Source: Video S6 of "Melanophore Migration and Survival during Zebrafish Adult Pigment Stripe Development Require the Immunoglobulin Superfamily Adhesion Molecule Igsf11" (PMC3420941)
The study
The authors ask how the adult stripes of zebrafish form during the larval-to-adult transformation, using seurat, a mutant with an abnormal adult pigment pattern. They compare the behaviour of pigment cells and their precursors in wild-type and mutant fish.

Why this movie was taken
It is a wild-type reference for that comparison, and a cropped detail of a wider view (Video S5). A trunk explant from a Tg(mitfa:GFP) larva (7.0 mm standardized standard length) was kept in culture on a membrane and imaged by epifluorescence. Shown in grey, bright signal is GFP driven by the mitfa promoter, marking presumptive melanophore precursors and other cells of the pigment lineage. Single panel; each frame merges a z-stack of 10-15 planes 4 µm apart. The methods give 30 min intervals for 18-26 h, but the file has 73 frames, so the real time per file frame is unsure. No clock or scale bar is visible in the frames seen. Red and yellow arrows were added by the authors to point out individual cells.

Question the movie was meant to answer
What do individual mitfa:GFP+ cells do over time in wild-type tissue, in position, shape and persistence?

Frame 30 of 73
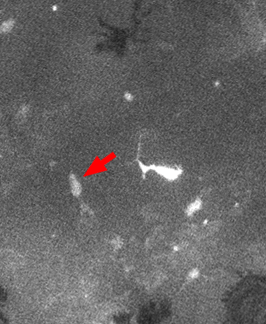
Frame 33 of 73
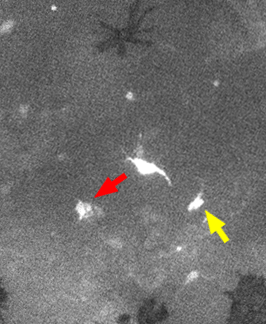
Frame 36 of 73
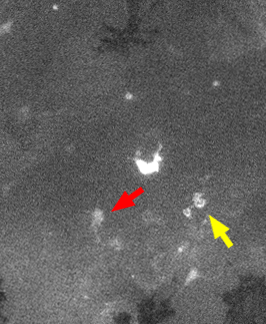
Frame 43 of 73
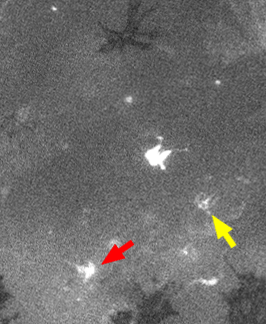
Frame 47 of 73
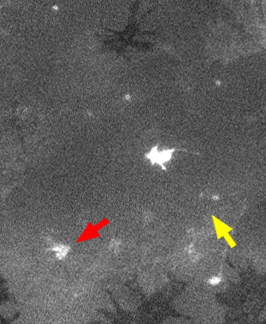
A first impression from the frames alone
A wild-type GFP+ cell condenses, becomes hollow and disappears in two abrupt steps. Frames: the cell is compact and bright at 33, two lumpy bodies at 35 and ring-like at 36-40. The smaller body is lost between 40 and 42. The larger persists as a mesh to 46, is flecks at 47 and is gone at 48. Inference: death is likely. The hollow phase lasts many frames but the losses are sudden, which fits removal or bursting piece by piece more than gradual fading. Rings could be vacuoles, excluded nuclear remnants or pieces inside a phagocyte, so vacuolating or lytic death is open as well as apoptosis. It matters because it puts loss of a marked cell in the wild-type baseline.

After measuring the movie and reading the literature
A healthy-fish pigment precursor breaks up and vanishes
In cultured tissue from a normal young zebrafish, one glowing pigment-precursor cell breaks into lumps that linger for hours and then disappear piece by piece; the authors had already captioned it as a rare fragmenting cell.

What is untested comes first: these movies carry no death, nuclear or phagocyte label, so the mode of death and the remover are inference.

What is seen is clear. Among mostly motile pigment-cell precursors in a wild-type trunk explant, the yellow-arrowed cell (1 of 1) is compact until frame 33, pinches off a lump at 34, and stands as two lumpy bodies to 40. The smaller is missing at 41. The larger becomes a mesh, is reduced to displaced flecks at 47, and is absent from 48. Region signal falls from about 20,000 at 35 to about 8,000-10,600 at 42-46, then 2,476 and 0, while two neighbours stay steady over the last step. The same cell in Video S5 shows no piece travelling off. Signal halves before the abrupt end, so "two abrupt steps" is too clean. Rings are visible by eye, but the numerical test failed its positive control.

Figure 8A's clock matches frames 6, 17, 27, 50 and 57, giving 30 min per frame: about 6.5 h of lumps.

The best explanation is fragmentation death followed by corpse removal. Seven events in two explants, picked by eye, all pass through a lumpy or beaded stage. In the seurat detail movie four cells vanish within one frame. Three events go otherwise. The arrowed cell goes in steps. A second, unarrowed wild-type cell in S5 forms ring-like lobes and fades over frames 63-69. A fifth seurat mass loses about 70% in one frame and leaves a lasting remnant, perhaps another cell. Sudden piecewise removal is therefore not general, and the reader's argument from abruptness to removal or bursting is only partly supported; leakage or quenching remains open. Culture stress may be the trigger: an earlier paper from this assay says longer imaging raised explant death.

The source paper already reports it. The Video S6 legend calls it "a rare mitfa:GFP+ cell undergoing fragmentation", and the S8 legend makes fragmentation and presumed macrophage clearance its criterion for death. Figure 8C counts wild-type deaths, about 5% of 132 by eye, so loss in the baseline is not hidden. Budi et al. 2011 used the same sign.

What is left is small: the lumpy stage lasts from about 1 to 6.5 h, and its end varies from cell to cell. I confirm the event, and rate it ordinary.

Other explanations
1. Rupture with GFP leakage, or quenching in a corpse: about 30%. For: halving of signal before loss, gradual fading of the S5 cell. Against: the small body went about 3 h before the large one; flecks displaced at 47. 2. Division with daughters leaving focus: about 2%; unequal meshed lumps, merged z-stacks; a nuclear-label test cannot be run. 3. Focus or exposure: about 1%; neighbours steady. 4. A live cell shedding vesicles or losing GFP: about 5%; one S8 lumpy mass lost 28,285 to 8,552 yet a stable remnant stayed to 73, which may be an overlapping second cell. 5. Culture stress as trigger (compatible with death): about 35%, untested; the S5 loss falls late in the culture.

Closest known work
Nearest: PMC3420941 (source; opened, passages): same cell, same reading. PMC3098192 (Budi 2011; opened, passages): Fig 8E legend and Video S15 legend, mitfa::GFP+ death shown by fragmentation and debris in the same assay; S15 is a kita mutant; also says longer imaging raised death in explants. PMC3664566 (vps11; opened, passages): caspase-independent pigment-cell fragmentation in larval mutants; different setting. PMC4553390: search abstract only, microglia. Left as new: only the hours-long lumpy stage and varied final loss.

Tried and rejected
Hollowness test: failed its positive control and gave signal in 3 frames only; hole-filling likewise found nothing. An automated S5 loss search returned no output and was not repeated, so the two S5 regions viewed are no census. My first claim that all repeats vanish in one frame was narrowed after checks. A beaded cell pair beside an S5 melanophore, frames 33-50, could be loss or movement and was not counted.

